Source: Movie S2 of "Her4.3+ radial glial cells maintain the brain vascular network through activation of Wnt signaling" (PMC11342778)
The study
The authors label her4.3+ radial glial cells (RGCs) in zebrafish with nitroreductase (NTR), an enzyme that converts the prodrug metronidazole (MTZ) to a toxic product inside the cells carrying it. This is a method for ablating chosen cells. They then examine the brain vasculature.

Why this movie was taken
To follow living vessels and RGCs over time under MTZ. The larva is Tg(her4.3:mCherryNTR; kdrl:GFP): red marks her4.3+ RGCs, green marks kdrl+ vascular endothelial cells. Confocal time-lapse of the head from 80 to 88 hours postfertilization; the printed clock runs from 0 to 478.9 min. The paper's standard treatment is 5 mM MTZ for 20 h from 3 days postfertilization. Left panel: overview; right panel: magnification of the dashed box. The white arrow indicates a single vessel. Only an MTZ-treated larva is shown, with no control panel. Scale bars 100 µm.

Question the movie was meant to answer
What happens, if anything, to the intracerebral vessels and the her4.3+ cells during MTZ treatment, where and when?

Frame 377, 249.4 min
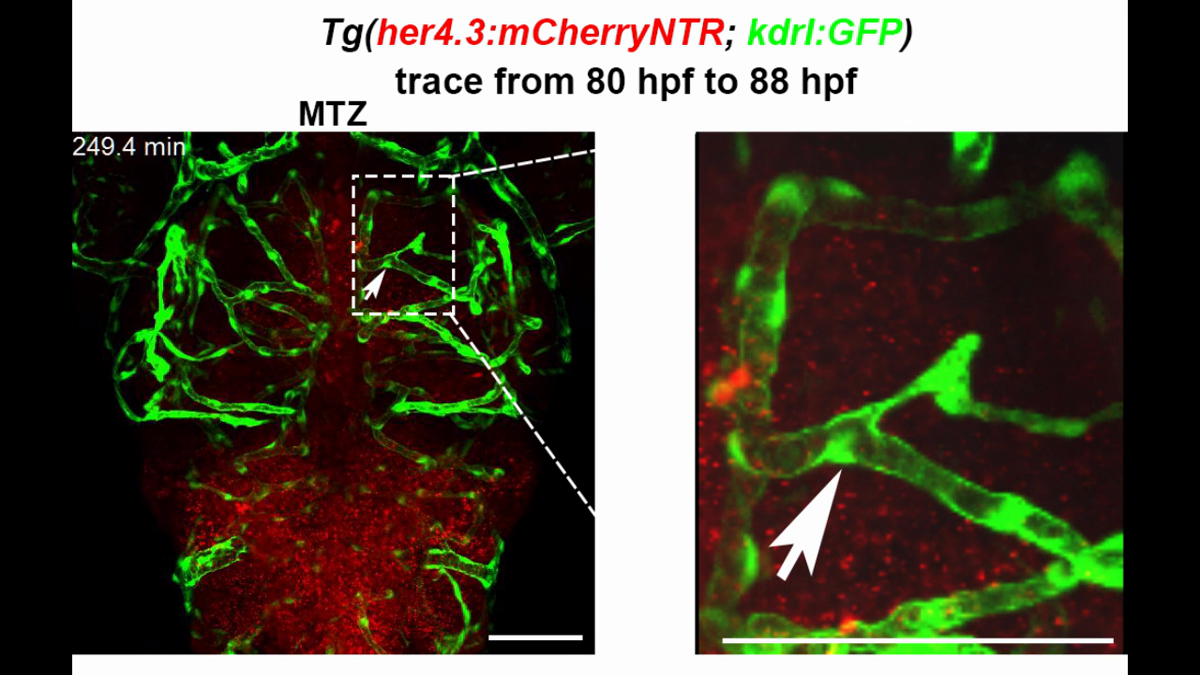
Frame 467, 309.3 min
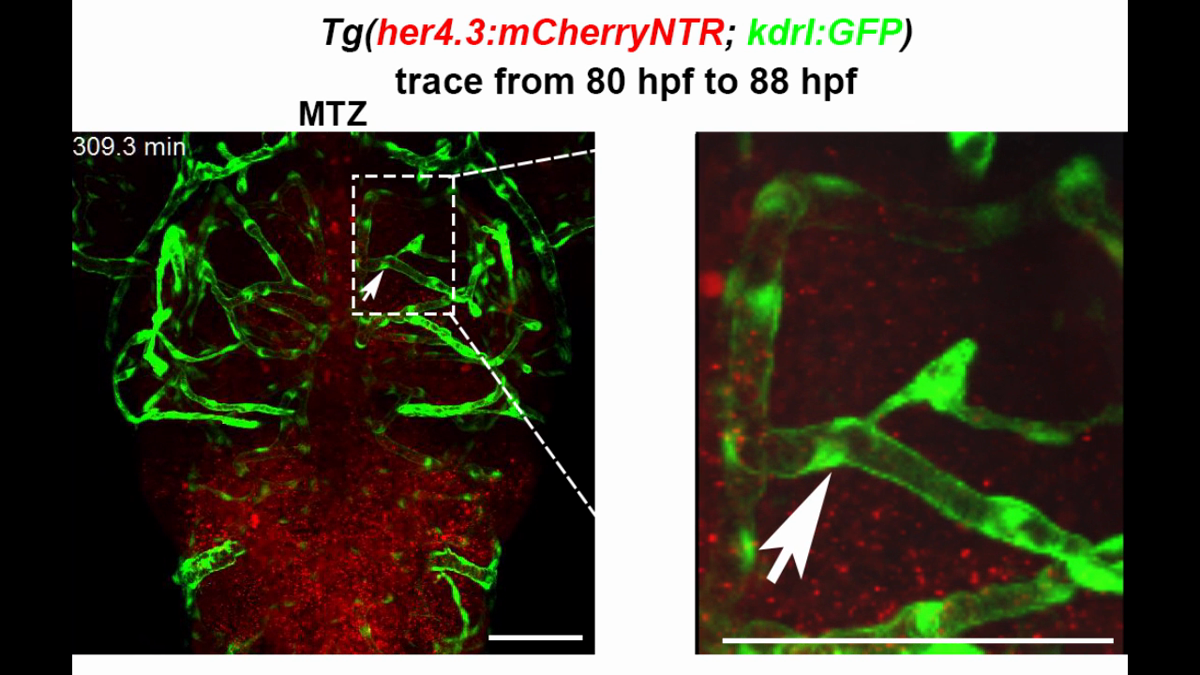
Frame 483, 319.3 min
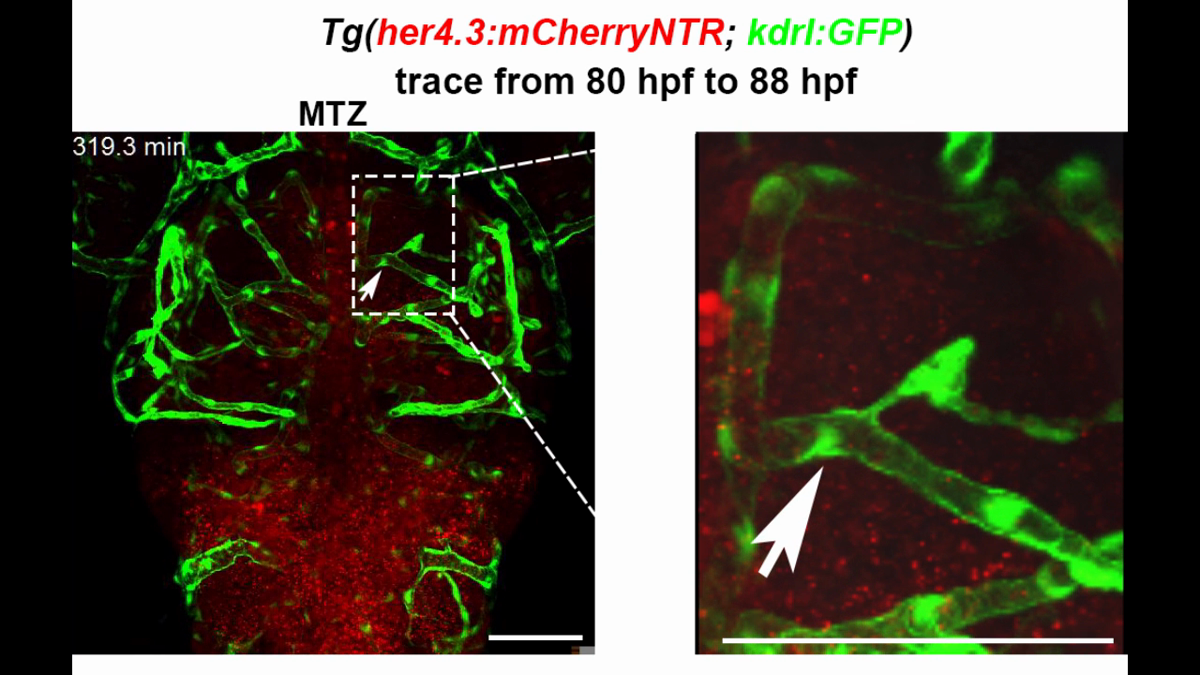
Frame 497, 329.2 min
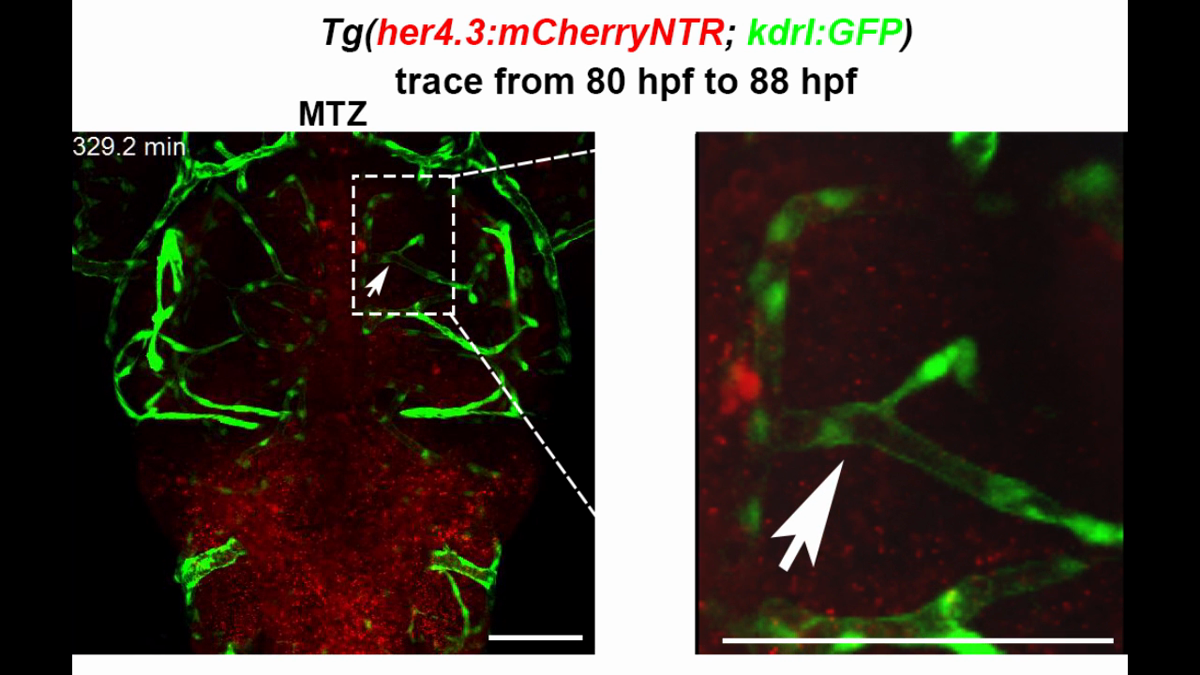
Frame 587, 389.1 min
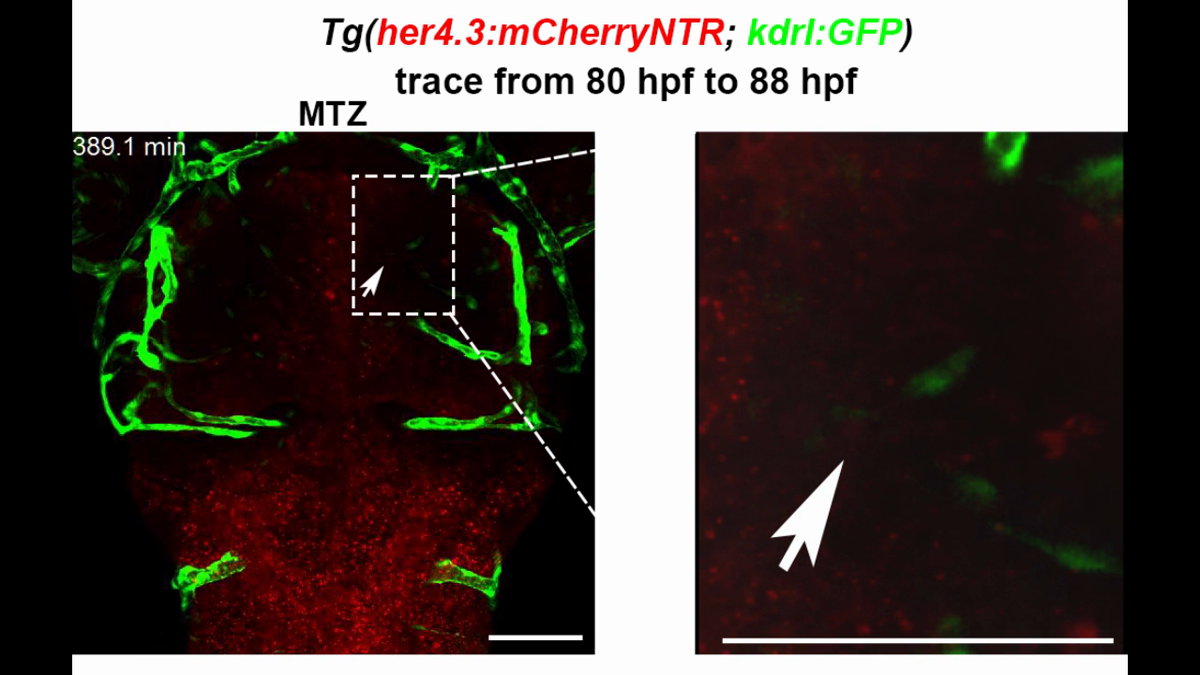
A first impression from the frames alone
Most inner vessel signal is lost in one step on both sides, together with the glial puncta. Between 319 and 329 min inner endothelium dims sharply on both sides within one ten-minute interval and midbrain puncta drop with it, while large outer vessels stay bright. Independent pruning of many segments would not be expected to synchronize like this. A shared trigger could be sudden loss of perfusion, tissue swelling or clouding, or a jump in imaged depth. A circulation stop would be the most interesting biological reading, but flow is not shown, and the simultaneous fall in a non-vascular marker favours an optical or depth contribution.

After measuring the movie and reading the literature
Brain vessels dim together as brain swells
In both filmed larvae losing radial glia, vessels inside the brain dimmed abruptly together just as the brain began to widen, yet 35 of 42 measured vessel stretches could still be traced right after, so this step is mostly a loss of brightness; its cause is untested.

What cannot be tested comes first. The movies are projections, with no raw stacks, transmitted light or flow tracer, so whether the tissue scatters more light, moves in depth or loses blood flow is not known.

The observation itself holds. In Movie S2 the vessels inside the brain fade slowly for five hours and then, between 319 and 329 min, lose 69% of their green signal on the left and 55% on the right. Of 26 inner segments, 22 dim together; in the second larva (S1) 16 of 16 do, at 345-360 min; in the one DMSO larva 0 of 13 do. Rostral and eye vessels in S2 keep their brightness, so the laser and display did not change. The glial red signal in S2 falls in the same frame.

Dimming is not the same as loss. With a strict tracing test, 19 of 26 segments in S2 and 16 of 16 in S1 are still found just after the step, against about 8.5 and 6.5 expected by chance; 7 in S2 are not. The brightened inset shows open tubes, and the arrowed one stays double-walled to 379 min. Tracing reaches chance by 399 min in S2.

The brain swells at this time. The S2 hindbrain widens 9 px in 319 min and then 25 px (about 27 um, 6%) in the next 50. S1 widens from its own step onward. Dimming starts with or just before the widening, so cause and effect are open.

The best explanation is a sudden brain-wide tissue change that swells the brain and reduces the light returning from depth, at about even odds. It fits the dark brain in Fig 2B and the swelling and scattering described in depolarized mammalian brain. Several measurements go against a simple veil: red blobs and hindbrain red in S1 barely change at the step, eye points in S1 are noisy at 0.64, and no depth ordering appears. Displacement and loss of GFP from dying endothelium remain live rivals.

This does not overturn the paper. Fixed, stained tissue lacks vessels, and blocking Wnt removes inner vessels while red in the brain stays visible, so real loss occurs. The narrower point is that, in 2 of 2 filmed MTZ larvae, the frame in which vessels seem to vanish should not be read as the moment they are lost. The paper reports the disappearance; I found no mention of the step or swelling in the passages read.

Decisive tests: raw stacks and transmitted light through the step, a non-vascular depth reference, a flow tracer, and imaging each minute with a voltage or calcium reporter.

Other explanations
1. Swelling moves deep vessels away from the lens or out of the stack (about 20%). For: in-plane shift of a few px at the step, some segments lost at once. Against: most dim along their length. Untested without z data.
2. Endothelial death with GFP leakage or quenching (about 20%). For: fading in place, nuclei outlast walls, TUNEL+ endothelium, S1 red blobs mostly kept. Against: S2 red falls in the same frame.
3. Operator or stage z jump (about 5%). Against: two larvae, widening, no recovery.
4. Whole-body circulatory arrest: unlikely; S1 red cells change position in outer vessels after the step and the paper reports flow there. Inner perfusion is untested; red blobs on green vessels fall 20 to 0 before the step, confounded by fading.
5. Independent pruning: does not predict 38 of 42 segments dimming together.
6. Bleaching, laser or display: excluded in S2 by eye and rostral vessels; in S1 by rostral points at 1.01.

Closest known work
Nearest result: PMC11342778 (source, opened): same larvae, same disappearance. Left as new: the synchronous step, its coincidence with brain widening, and that 35 of 42 segments are still traceable just after.
Nearest mechanism: PMC8536653 (opened in part): review of sudden brain-cell swelling in spreading depolarization followed by light-scattering beading; mammalian ischemia, no glial ablation or vessel reporter.
PMC3430631 (opened in part): reflectance changes in hypoxic rat slices.
PMC5123865 (opened in part): zebrafish radial glia ablation gives excess trunk sprouting; no brain fade in the passages read.
Abstract openings only: PMC3419171 and PMC6031709 (developmental brain vessel pruning), PMC4480008 (light loss with depth in larval brain).

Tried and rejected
- My earlier wording, that the vessels stay near-intact with preserved calibre, is narrowed: 7 of 26 S2 segments failed the strict test, calibre was measured in one vessel and varied 29-38 px.
- Loose 7-px tracing: null too high to discriminate.
- Optical-flow ratio maps: biased, displacement only.
- Right outer midbrain green and vessel separation flicker between images; not used.
- Depth ordering from pre-step brightness: none at the step.
- Flow from red-cell position: confounded.
- Seven literature searches found no paper on swelling or clouding after brain radial glia ablation.

